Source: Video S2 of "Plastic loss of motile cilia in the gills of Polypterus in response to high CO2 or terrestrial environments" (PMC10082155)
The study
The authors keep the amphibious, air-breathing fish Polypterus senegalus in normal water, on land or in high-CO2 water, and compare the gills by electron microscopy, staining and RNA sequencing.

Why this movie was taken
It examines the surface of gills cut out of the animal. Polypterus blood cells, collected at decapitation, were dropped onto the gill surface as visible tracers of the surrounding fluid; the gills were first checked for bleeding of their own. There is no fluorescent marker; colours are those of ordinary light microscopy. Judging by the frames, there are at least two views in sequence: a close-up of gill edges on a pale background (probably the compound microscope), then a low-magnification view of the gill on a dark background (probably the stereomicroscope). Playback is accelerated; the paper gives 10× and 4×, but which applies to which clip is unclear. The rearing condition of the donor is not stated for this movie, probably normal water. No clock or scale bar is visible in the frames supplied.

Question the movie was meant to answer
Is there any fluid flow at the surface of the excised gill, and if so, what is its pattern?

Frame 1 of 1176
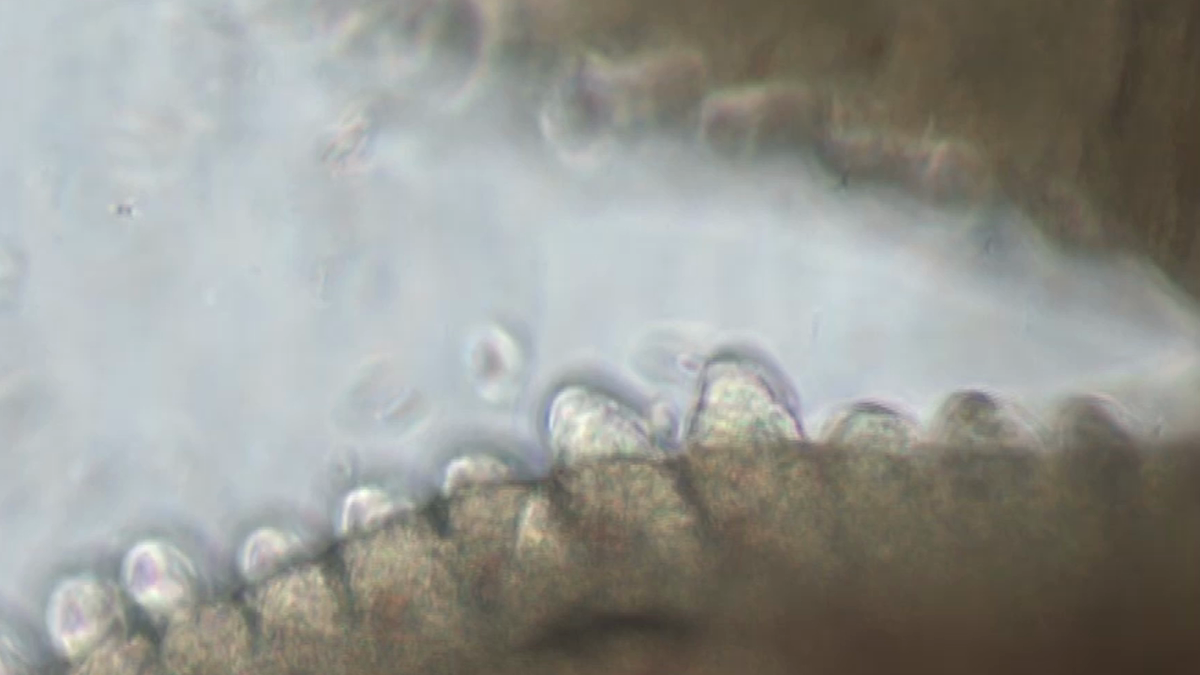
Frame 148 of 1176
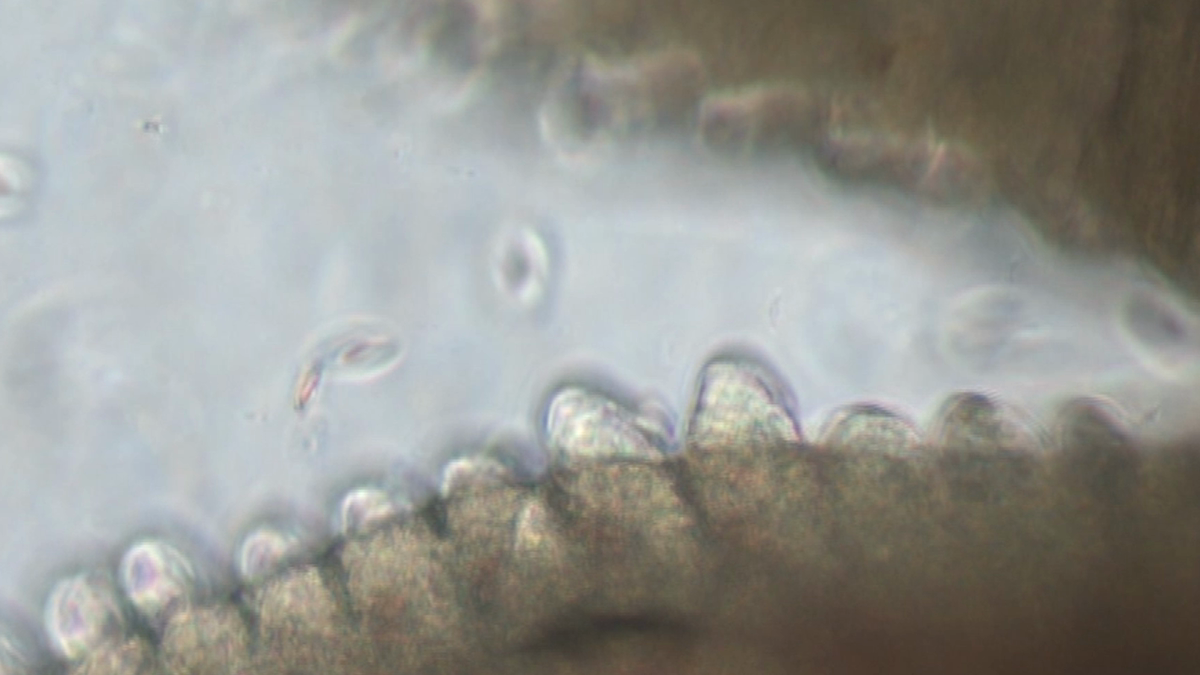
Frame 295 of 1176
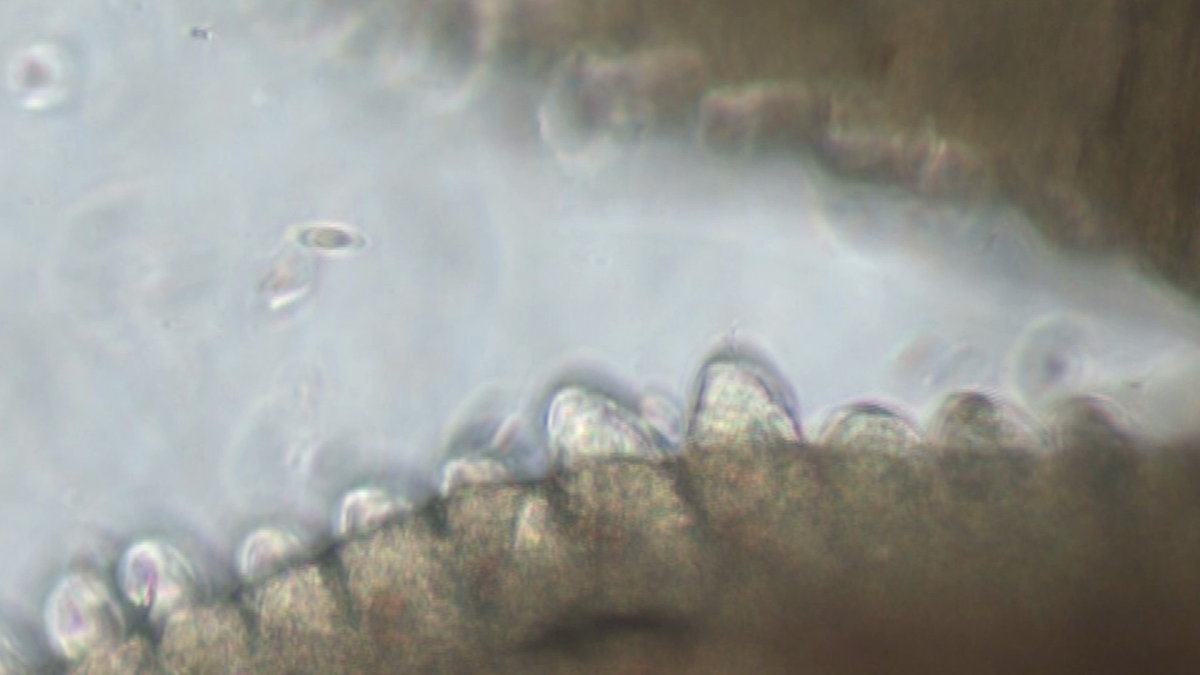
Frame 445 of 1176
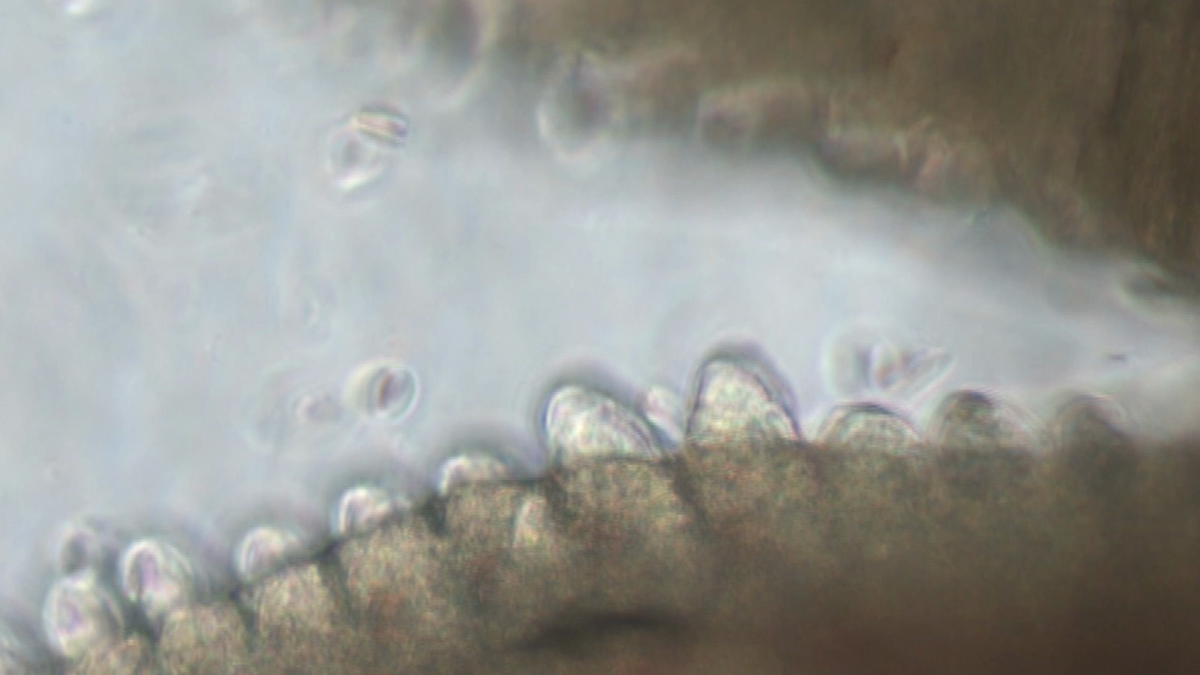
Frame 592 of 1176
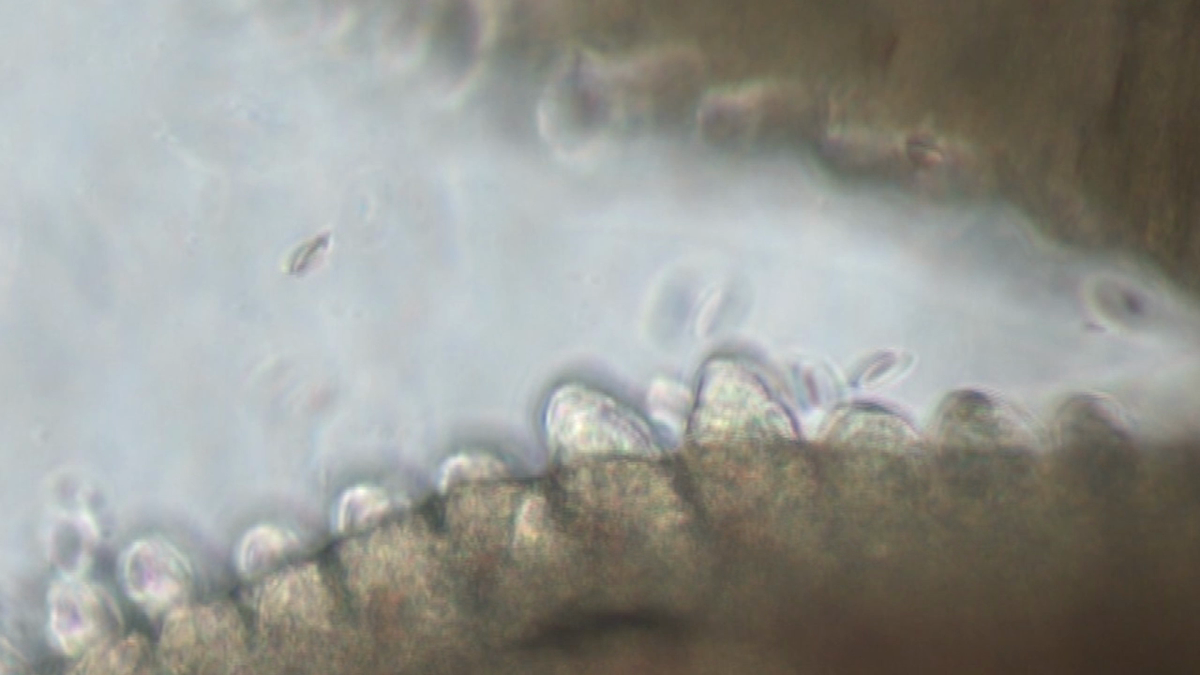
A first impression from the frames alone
One interlamellar gap repeatedly works as an inlet: three separate tracers dip into it. Seen: a blurred cell above this gap sinks and crosses the lower of the two tall projections (1-68). A tiny rod-like particle approaches from the narrow-end side, passes over the crest of the tallest projection and descends its far flank into the gap, speeding up as it nears the surface (1 to about 403-436). A third, blurred cell is drawn down the same way (592-671). The notes credit only the last as inflow. Inference: a repeated entry point just upstream of the fast strip suggests a fixed inlet and outlet set by lamellar geometry or by where ciliated cells sit. Water would then be pulled between lamellae, where exchange occurs, rather than only sliding over their crests. Suction into a gap is not expected from settling, and the tiny particle makes settling of dense cells less likely as the cause.

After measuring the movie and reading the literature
Tracers pass the gap; no sign of inlet
Three drifting particles do dip beside one gap between gill folds, but 3 of 3 carry on past the next fold and speed away along the filament, so the movie shows them crossing this gap and gives no evidence that it is an intake, although depth could not be measured.

The test that would settle this, tracking in depth, cannot be run on this movie. What follows is from projected images of one filament edge.

The first reader saw three tracers sink into the gap between the two tallest projections and proposed a fixed water intake. The sinking is real in 3 of 3: a blurred cell (frames 1-68), a tiny rod (to about 451) and a second blurred cell (595-667) move down beside the tallest projection. Tissue is steady to 0.25 px vertically and 2.75 px sideways, and repeated frames only slow the updates.

The claim fails on what happens next: 0 of 3 end in the gap. The first cell is seen superimposed on the lower projection at frames 79-83 and reappears beyond it at 85-93. The other cell does the same at 679-705. The rod, which the first reader stopped following at 403-436, is at x 628 at frame 469, 566 at 505 and 445 at 517. It does speed up near the gap, from about 0.3 to 1.3 px per frame, but reaches about 10 only after leaving the lower projection.

A fourth cell descends on the other side of the tallest projection and runs past the gap. A kymograph along the edge shows these four as the fast streaks at the gap, and 4 of 4 run on. One blurred object lying in the gap moves slowly outward, y 416 to 366, while tracers pass; its identity and depth are unknown.

Some measurements do not favour my reading. The rod stays sharp while crossing, so it was not shown to pass well in front of or behind the gap. The two cells sharpen as they leave, so they move in depth, and a shallow loop between lamellae remains possible. In the second clip, 5 of 24 tracers moved up to tissue and 4 near tissue moved away, so I claim no general attraction to gill edges.

The best reading is ordinary: a right-to-left current along this edge picks up tracers that dip toward it. The paper already reports root-to-tip movement of blood cells with constant direction, and shows ciliary tufts on filaments. That cilia drive this current is untested here. Flow toward and away from ciliated surfaces is known in coral and in models of cilia clusters. As stated, the finding comes from cutting tracks short, and it deserves a low score.

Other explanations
1. Shallow loop: water dips partly between lamellae at unknown depth and leaves over the next one. For: tracks curve down 30-90 px; rod stays sharp; cells 1 and 3 change focus. Against: tracers are seen superimposed on the lower projection and reappear at its far side; the gap object is not drawn in. About 0.14.
2. Fixed inlet at this gap. For: 3 tracers dip there. Against: 0 of 3 stay, 1 of 4 dips elsewhere, gap object moves outward, fastest flow is downstream. About 0.03.
3. Settling, or stage or bulk drift. Against: opposite motions coexist, the rod accelerates about 30-fold, tissue is steady. About 0.02.
4. Video artefact. Repeated frames and a roughly 2-px sideways shift near f305 exist but cannot make these tracks. About 0.01.
The gap object may be a blood cell, shed epithelial cell or loosely attached tissue; identity and depth are unknown.

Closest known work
PMC10082155 (source, opened) is the nearest: same movie, reports along-surface root-to-tip flow, which accounts for these tracks; does not describe dips at gaps, the downstream speed peak or the outward-moving gap object. What is left as new is only those descriptive details from four tracers and one object.
PMC7200650 (opened): ciliary vortices over coral tissue with water moving toward and away from the surface, mapped by velocimetry with an arrested-cilia control; same kind of near-surface exchange, different animal.
PMC12779159 (opened): simulation of cilia clusters giving directed transport, swirls and vertical mixing; same principle, airway model.
Kemp 1996, larval lungfish gill cilia: known only through the source's citation, not opened.

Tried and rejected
Automatic tracks of cells 3 and 4 locked onto the gap object after about f685 and f745, and that of cell 1 stalled after f97; later positions were read from background-subtracted montages. Rod detection at f433-451 is confounded by the gap object's edge (background SD 12-16), so continuity there rests on the montage sequence. Rod sharpness was tried as a depth proxy and did not show it leaving the focal plane. A general 'tracers approach the edge' claim from clip 2 was dropped after the count came out mixed. First full-array load ran out of memory. Five searches found no other open paper on flow at Polypterus gills.

